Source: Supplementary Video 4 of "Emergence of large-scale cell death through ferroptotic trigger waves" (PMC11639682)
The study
The authors put cultured human cells under ferroptotic stress (ferroptosis is an iron- and lipid-peroxidation-dependent form of cell death) and film where and when cells die. They use erastin, which blocks cystine uptake, and start death at a chosen place and time with blue light.

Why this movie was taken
To view cellular reactive oxygen species (ROS) and cell death in the same field. The cells are erastin-treated RPE-1 (human retinal pigment epithelial) cells. Yellow is CellROX, a general ROS dye. Cyan is a nuclear DNA dye; a change from cyan to white reports cell death. The red dashed circle is the photoinduction area (standard protocol: 432 nm, 10 s, about 0.2 mm², 8 h after erastin). Yellow outlines with hour labels are drawn by the authors from the ROS signal; hours count from photoinduction. Single panel, widefield, 10x objective, tiled; images generally 1 h apart. Scale bar 400 µm. The file opens with a title card.

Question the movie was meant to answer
After local light exposure, where and when do the ROS signal and cell death change, and how do the two relate in space and time?

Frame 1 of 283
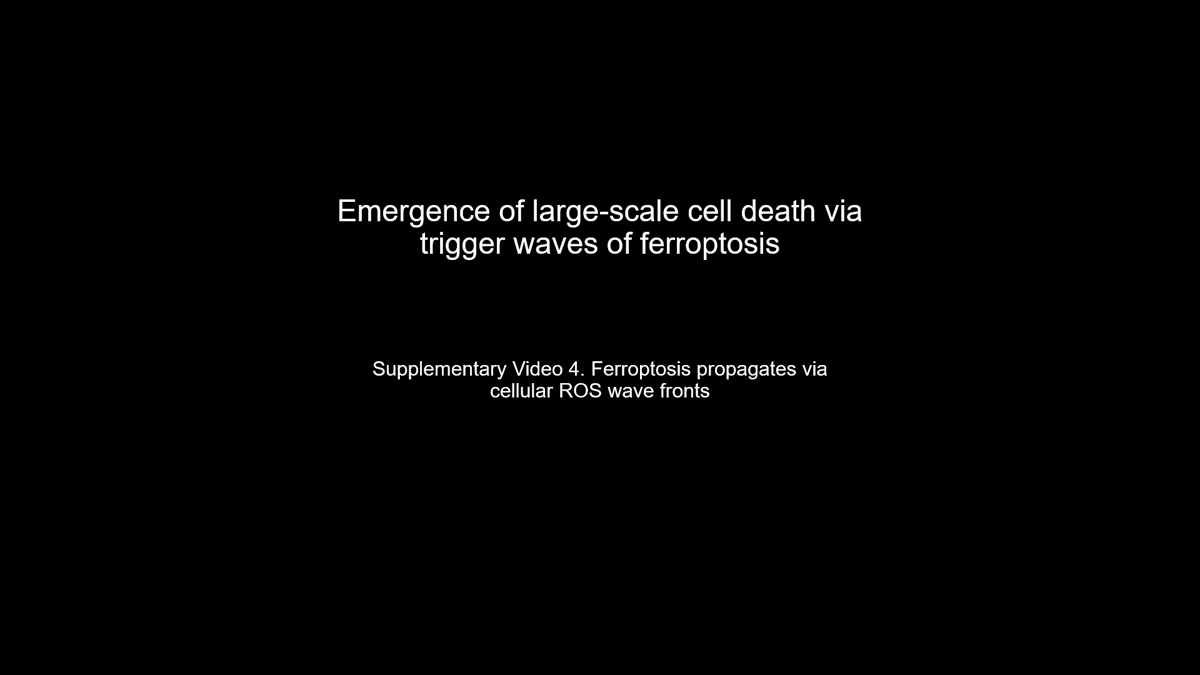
The system is a sheet of RPE-1 cells, human retinal pigment epithelial cells whose membranes are rich in oxidizable polyunsaturated lipids. Normally such cells import cystine through system xc⁻, reduce it to cysteine and build glutathione, which the enzyme GPX4 spends to detoxify lipid peroxides before iron can turn them into chain-propagating radicals. Erastin blocks that import, so after about 8 h under the standard protocol the cells should be short of glutathione: probably still alive, but with little reserve against further oxidation. Blue light then adds a brief oxidative push to one small patch.

The experiment asks whether the damage stays in that patch or recruits unlit neighbours. In a trigger wave, each cell's ROS would amplify itself and push the next cell over threshold, so the front should keep its speed and strength; simple diffusion from the lit patch should slow and fade. CellROX reports general oxidation rather than lipid peroxides specifically, and the nuclear dye reports death, so their order at each place matters.

No cells are visible yet, so their state cannot be judged: this frame is only the title card, which gives the authors' conclusion, ferroptosis spreading by ROS wave fronts, still to be tested against the images.

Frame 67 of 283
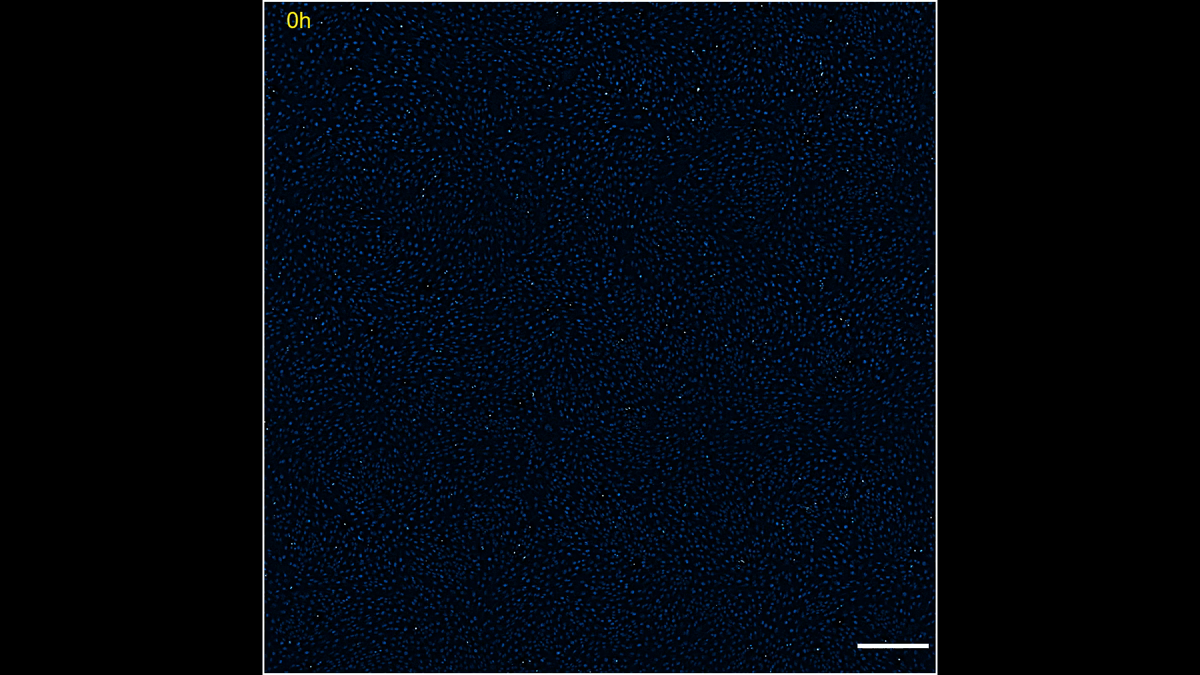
At 0 h the RPE-1 sheet is still alive: nearly every nucleus keeps the dim DNA-dye signal of an intact cell. How oxidized it is cannot be judged, because CellROX is essentially blank across the whole field apart from isolated specks, without even a faint cellular background. No patch stands out from the rest. This fits cells that survive erastin with a thinned glutathione reserve, though CellROX cannot show that depletion, and any oxidation below this display's range would be missed.

A few isolated nuclei or specks are bright white or yellowish, scattered across the field rather than clustered. They are probably background deaths or debris. None is surrounded by a ring of dying neighbours, so there is no sign yet that a single death recruits others, although one time point cannot exclude it.

The cells form a nearly continuous sheet several millimetres wide, their elongated nuclei aligned in local swirls, as expected of crowded RPE-1 cells. Few gaps would therefore interrupt a signal passing between neighbours. No response to light is visible yet.

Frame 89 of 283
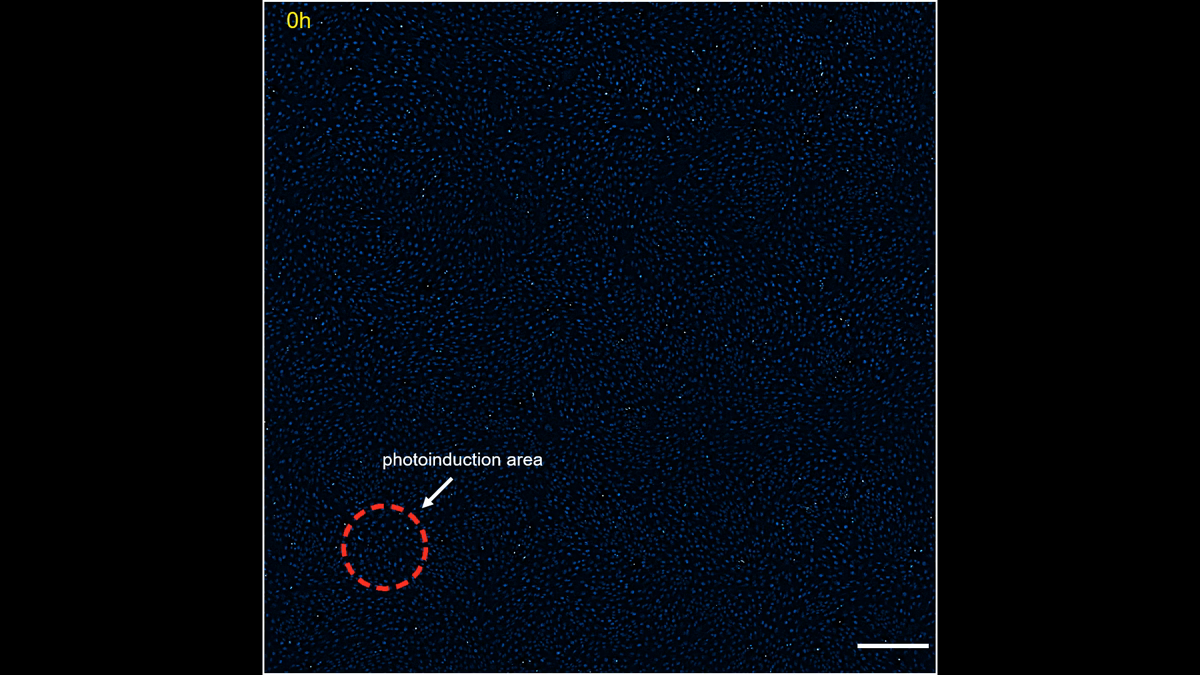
The sheet has not changed: the clock still reads 0 h and the same nuclei hold the same dim signal, with no new CellROX signal or deaths. What the authors have added is the location of the photoinduction area, a patch roughly 0.5 mm across near one corner of the field. Before any visible response, RPE-1 cells inside it match their unlit neighbours in density and nuclear signal, with no cluster of dead cells, so nothing visible marks this patch as already failing.

The 432 nm light probably excites endogenous photosensitizers such as flavins or porphyrins, producing a short ROS burst in cells whose antioxidant reserve is already low; these frames cannot show that step. Because the patch sits off-centre, it leaves about 4 mm of unlit, erastin-treated cells toward the opposite corner. That long run can test whether oxidation and death keep advancing at a steady speed or fade with distance.

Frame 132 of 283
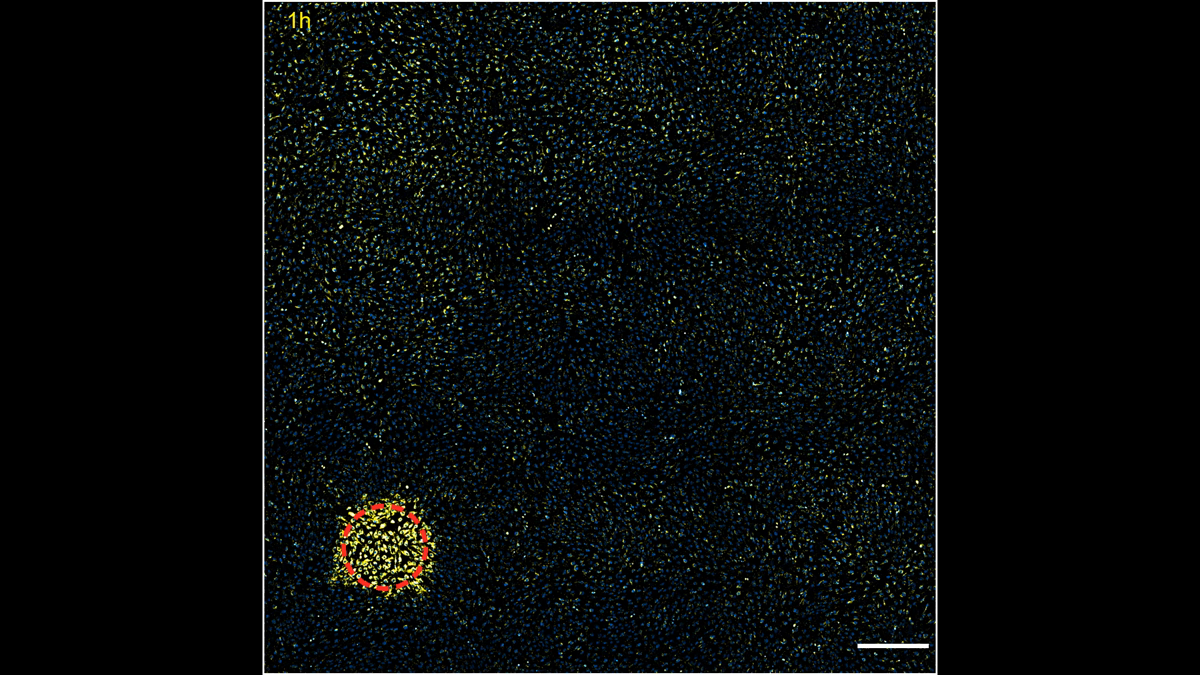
The lit RPE-1 cells have become strongly oxidized within the first hour: CellROX fills nearly every cell body in the photoinduction area, then drops sharply outside it. Light-made radicals have probably overwhelmed the little glutathione left, letting iron-driven lipid peroxidation feed itself. Bright cells also extend about 50-90 µm past the circle, a few cells deep. That could be the first spread to neighbours or simply scattered light, so one time point cannot establish a wave.

Oxidation seems to precede most death here. Many lit cells show CellROX around a still dim nucleus, though some central cells look whitish and shrunken, with gaps between them; overlapping signals make deaths hard to count.

Weaker, patchy CellROX now appears across the whole unlit sheet without matching mass death, probably reflecting erastin stress, dye loading or uneven tiles. It was blank everywhere at 0 h, but the display's black level also changed between the two time points, so this need not be a real rise in oxidation. The contrast between lit and unlit cells within this hour is the safer evidence.

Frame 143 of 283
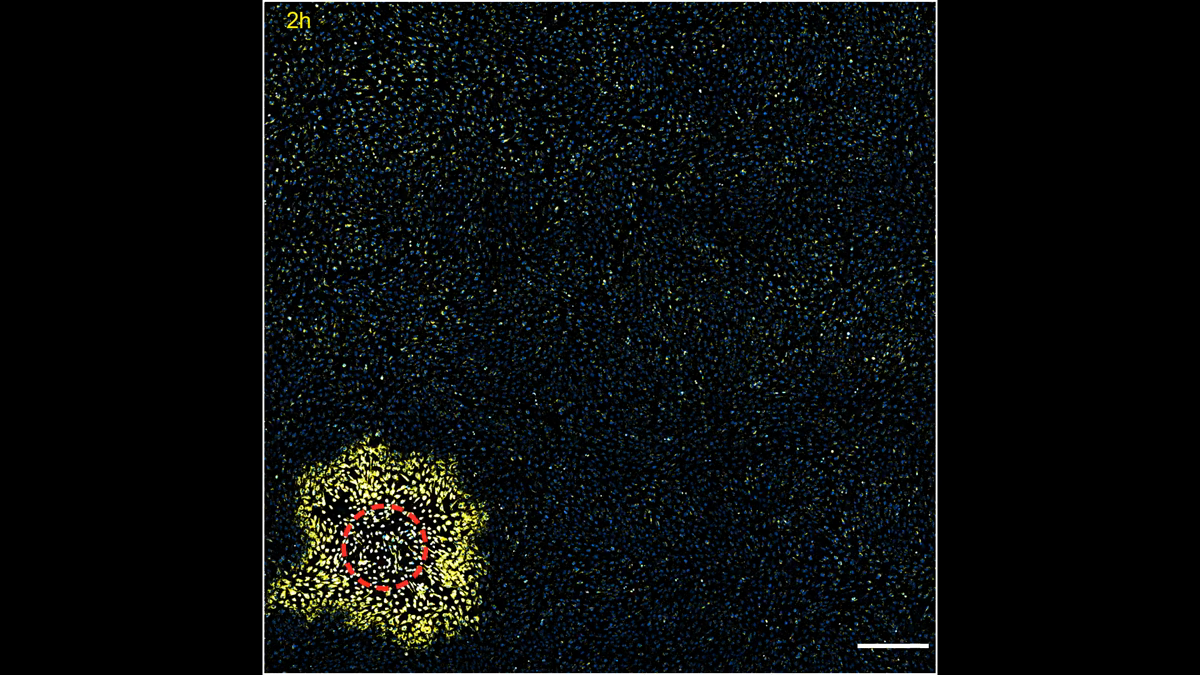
Oxidation is now spreading through RPE-1 cells that were never lit: over this hour the strong CellROX edge moved outward by roughly 200-380 µm, about 3-6 µm/min depending on direction. A brief exposure can't explain this new recruitment by scattered light. The edge stays bright and sharp, as expected if each cell amplifies its own lipid peroxidation before affecting the next, but one interval cannot show constant speed. The lobed front suggests that neighbours differ in susceptibility or coupling.

Death follows behind. In the photoinduction area CellROX has retreated from most cell bodies, leaving small, separated white nuclei whose DNA-dye signal has risen well above that of unlit cells, probably because failing membranes let the dye in. Some of that whiteness may still be CellROX lying over the nucleus, so how far death has gone is uncertain. This dying core already extends past the circle, grading into white nuclei with CellROX around them, then into oxidized cells with dim nuclei only at the outermost rim. Thus oxidation precedes the nuclear change, in the lit cells by no more than about an hour. Beyond the rim, the sheet keeps only weak, patchy CellROX without mass death.

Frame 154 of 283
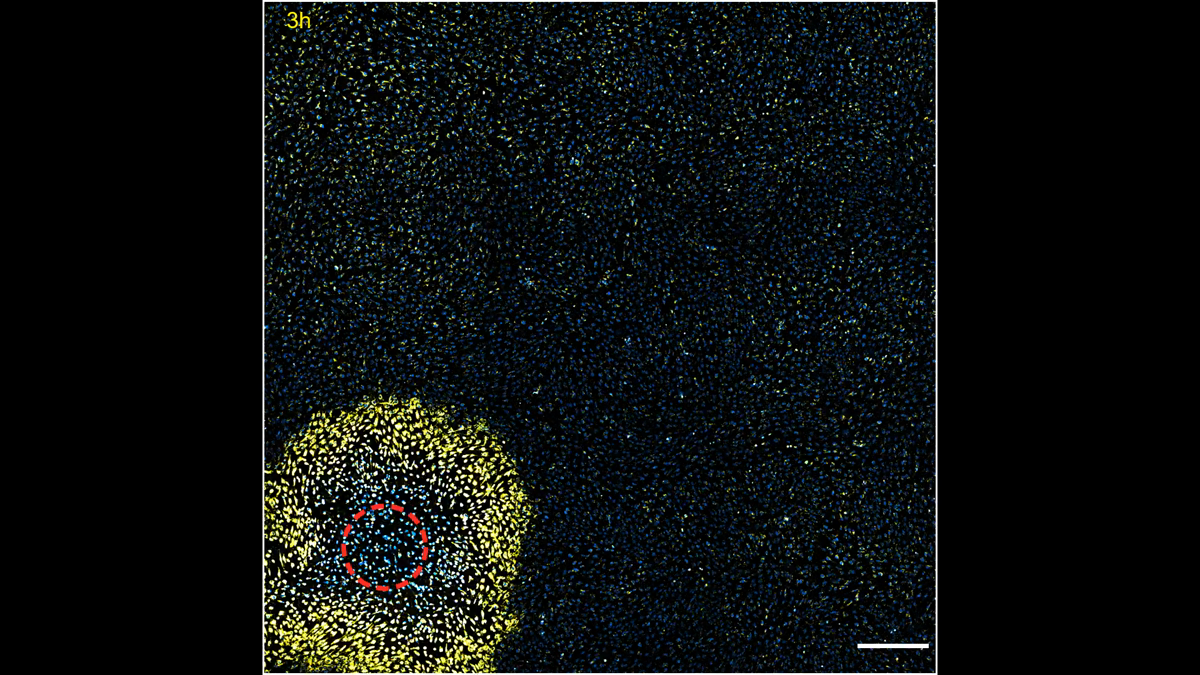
Oxidation keeps recruiting unlit RPE-1 cells without visibly weakening: the CellROX front advances another 240-310 µm or so where it can be tracked, about 4-5 µm/min, within the previous hour's range. Diffusion from one source should slow and dim, so this favours relay by self-amplifying cells, though two intervals remain few. Notches have filled, making the front rounder, as expected when lagging cells are flanked by oxidized neighbours. No separate foci appear ahead, so spread looks contiguous.

Nuclear change follows within the hour: cells in the strongly oxidized rim at 2 h now mostly have whitish, compact nuclei, while the newly recruited rim is rich in CellROX. In and around the photoinduction area, the shrunken, separated nuclei have turned from white to bluish. They have lost residual CellROX rather than recovered, because their DNA-dye signal stays far above that of unlit cells. What remains is an intermediate level of DNA dye, as if it is still entering.

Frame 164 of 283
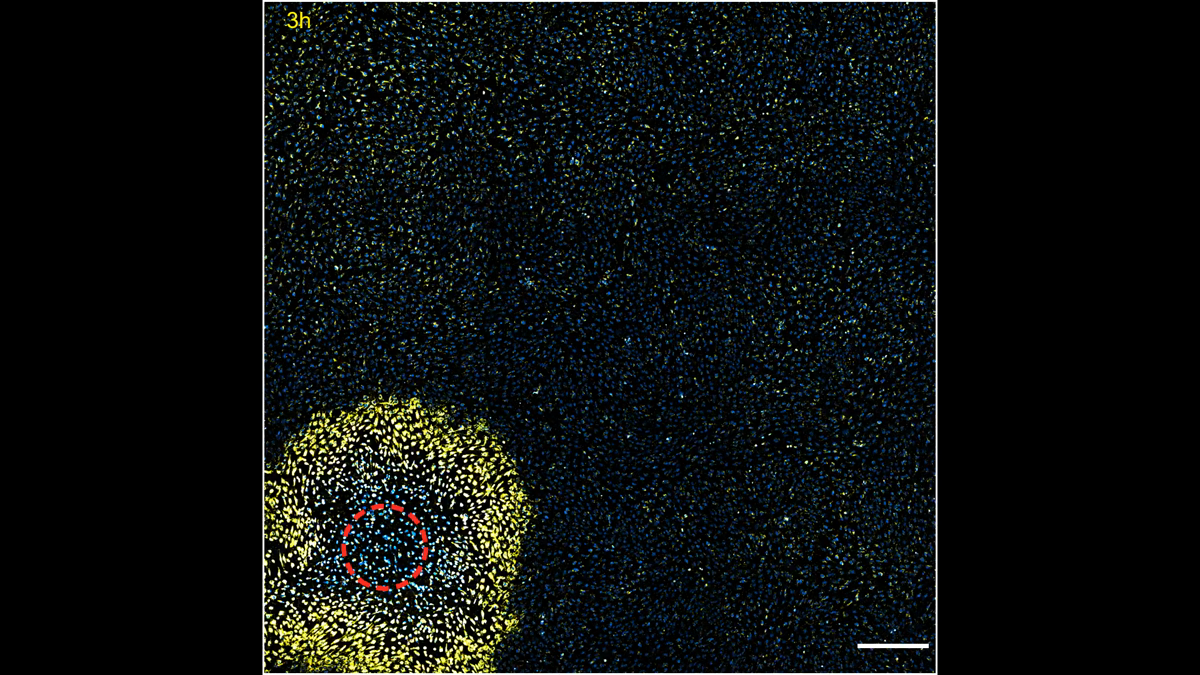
The RPE-1 sheet has not moved on: the clock still reads 3 h, and the CellROX front, the whitish nuclei behind it and the unlit cells ahead are all the same. This is the same time point held on screen, so it adds no evidence that the wave has paused and no new speed measurement.

The held view does show how abruptly cells switch state. Just beyond the rim, cells keep dim nuclei and little CellROX, no more than cells millimetres away, so a broad gradient of rising oxidation ahead of the front is not visible. That fits a threshold response, in which a cell stays near baseline until its neighbours push it into self-amplifying oxidation, probably through iron-driven lipid peroxidation. A weak gradient below the display range could still be there, and CellROX does not identify the signal that passes between cells.

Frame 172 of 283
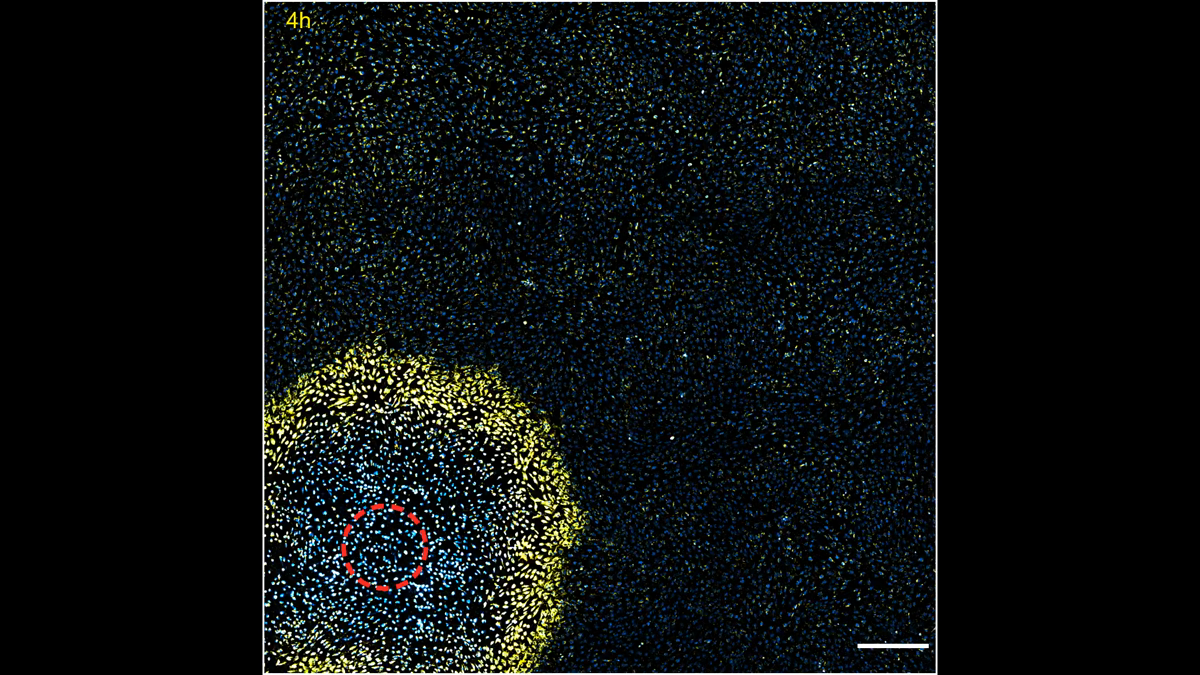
Oxidation keeps passing from cell to cell at an almost unchanged pace: the CellROX front moves another 270-310 µm or so through unlit RPE-1 cells, again about 4.5-5 µm/min. It is now about 1.1 mm from the centre of the photoinduction area, still bright and sharp-edged. Three similar intervals make relay by self-amplifying cells more convincing than diffusion from the lit patch, though hourly sampling would hide brief pauses.

CellROX is now a travelling band, strongest in its outer 200 µm or so and gone by about 350-400 µm. Because the front moves steadily, distance behind it stands in for time. Nuclei are dim only at the outermost rim; by about 75-175 µm in, some 15-35 minutes after recruitment, their DNA-dye signal has more than doubled while CellROX is still strong. Membranes therefore probably begin to leak during the oxidized phase, though CellROX overlap may exaggerate this, and CellROX is lost over roughly the next hour. The spent core shows no second rise. A few weakly positive cells lie just beyond a bulge in the rim, perhaps early recruits; elsewhere the sheet ahead remains without mass death.

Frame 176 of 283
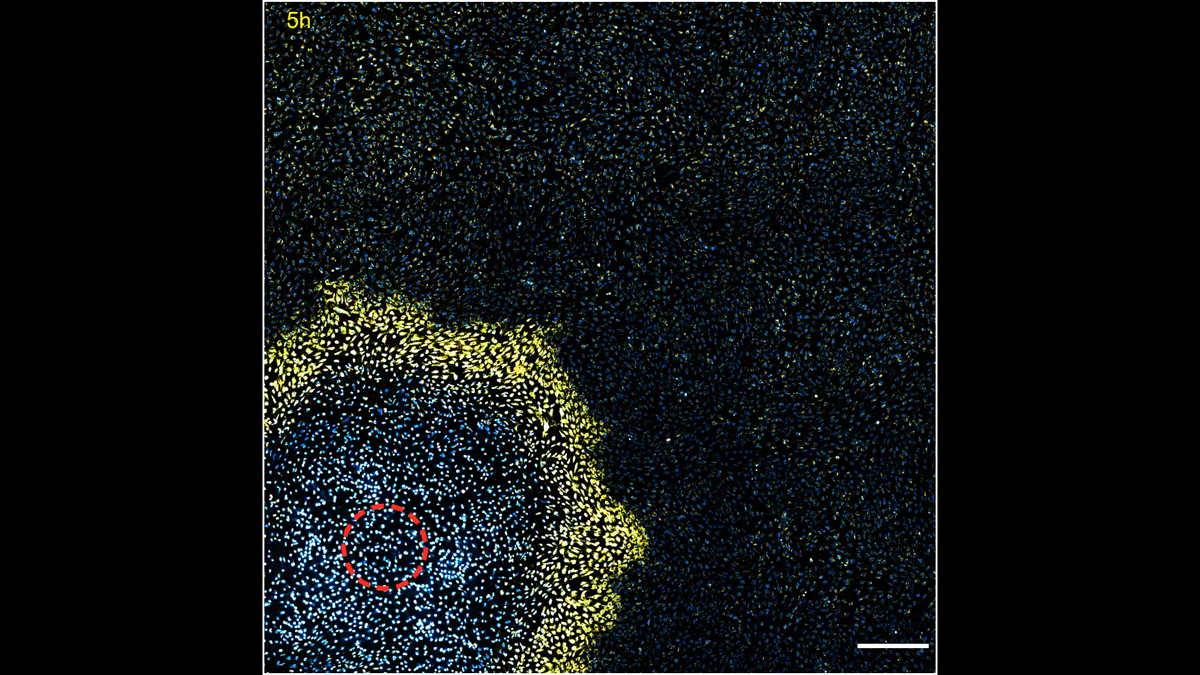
Oxidation keeps recruiting unlit RPE-1 cells without slowing overall, but now less evenly. Most of the CellROX front advances another 230-350 µm (about 4-6 µm/min), while one lobe gains roughly 400 µm and a stretch beside it only about 160-180 µm, leaving notches between lobes. Leading cells are now roughly 1.5 mm from the centre of the photoinduction area and as strongly oxidized as earlier recruits, again favouring relay over a fading diffusive signal.

The bulge seen at 4 h has become that leading lobe and engulfed the weakly positive cells just ahead of it, so they were plausibly early recruits. Local differences in density, cell alignment or remaining antioxidant reserve probably set how readily each patch ignites; the rounding I noted at 3 h was therefore not a lasting trend.

The nuclear change keeps pace: much of the 4 h band now has compact, whitish nuclei with less surrounding CellROX, while cells beyond the new rim show no mass death.

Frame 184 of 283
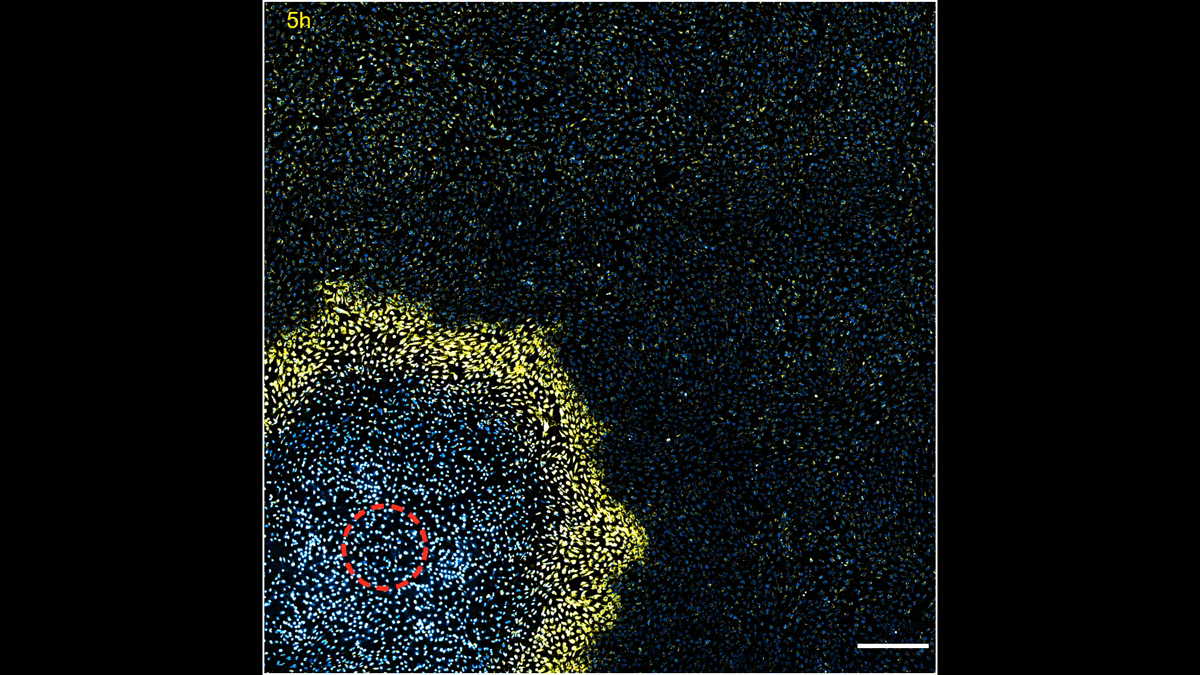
The RPE-1 sheet has not advanced: the clock still reads 5 h, and the same cells make up the CellROX band, the dead core and the unlit sheet ahead. This is one time point held on screen, so it neither shows a pause nor adds a speed measurement.

The held view does refine how death follows oxidation. Just inside the band, many cells that have already lost strong CellROX have smaller, bluish nuclei, less white than those nearer the photoinduction area. Dying cells therefore lose CellROX before their DNA staining peaks, probably as leaky membranes let the ROS dye out and the DNA dye in gradually. The bluish zone need not mean that DNA staining falls: CellROX overlap whitens nuclei within the band, and its loss unmasks their true, intermediate level. In the authors' recording that shows only the nuclear dye, nuclei brighten steadily, without a dip, over about three hours. Nuclear brightening thus starts inside the oxidized band and finishes hours behind it, so no single lag describes death.

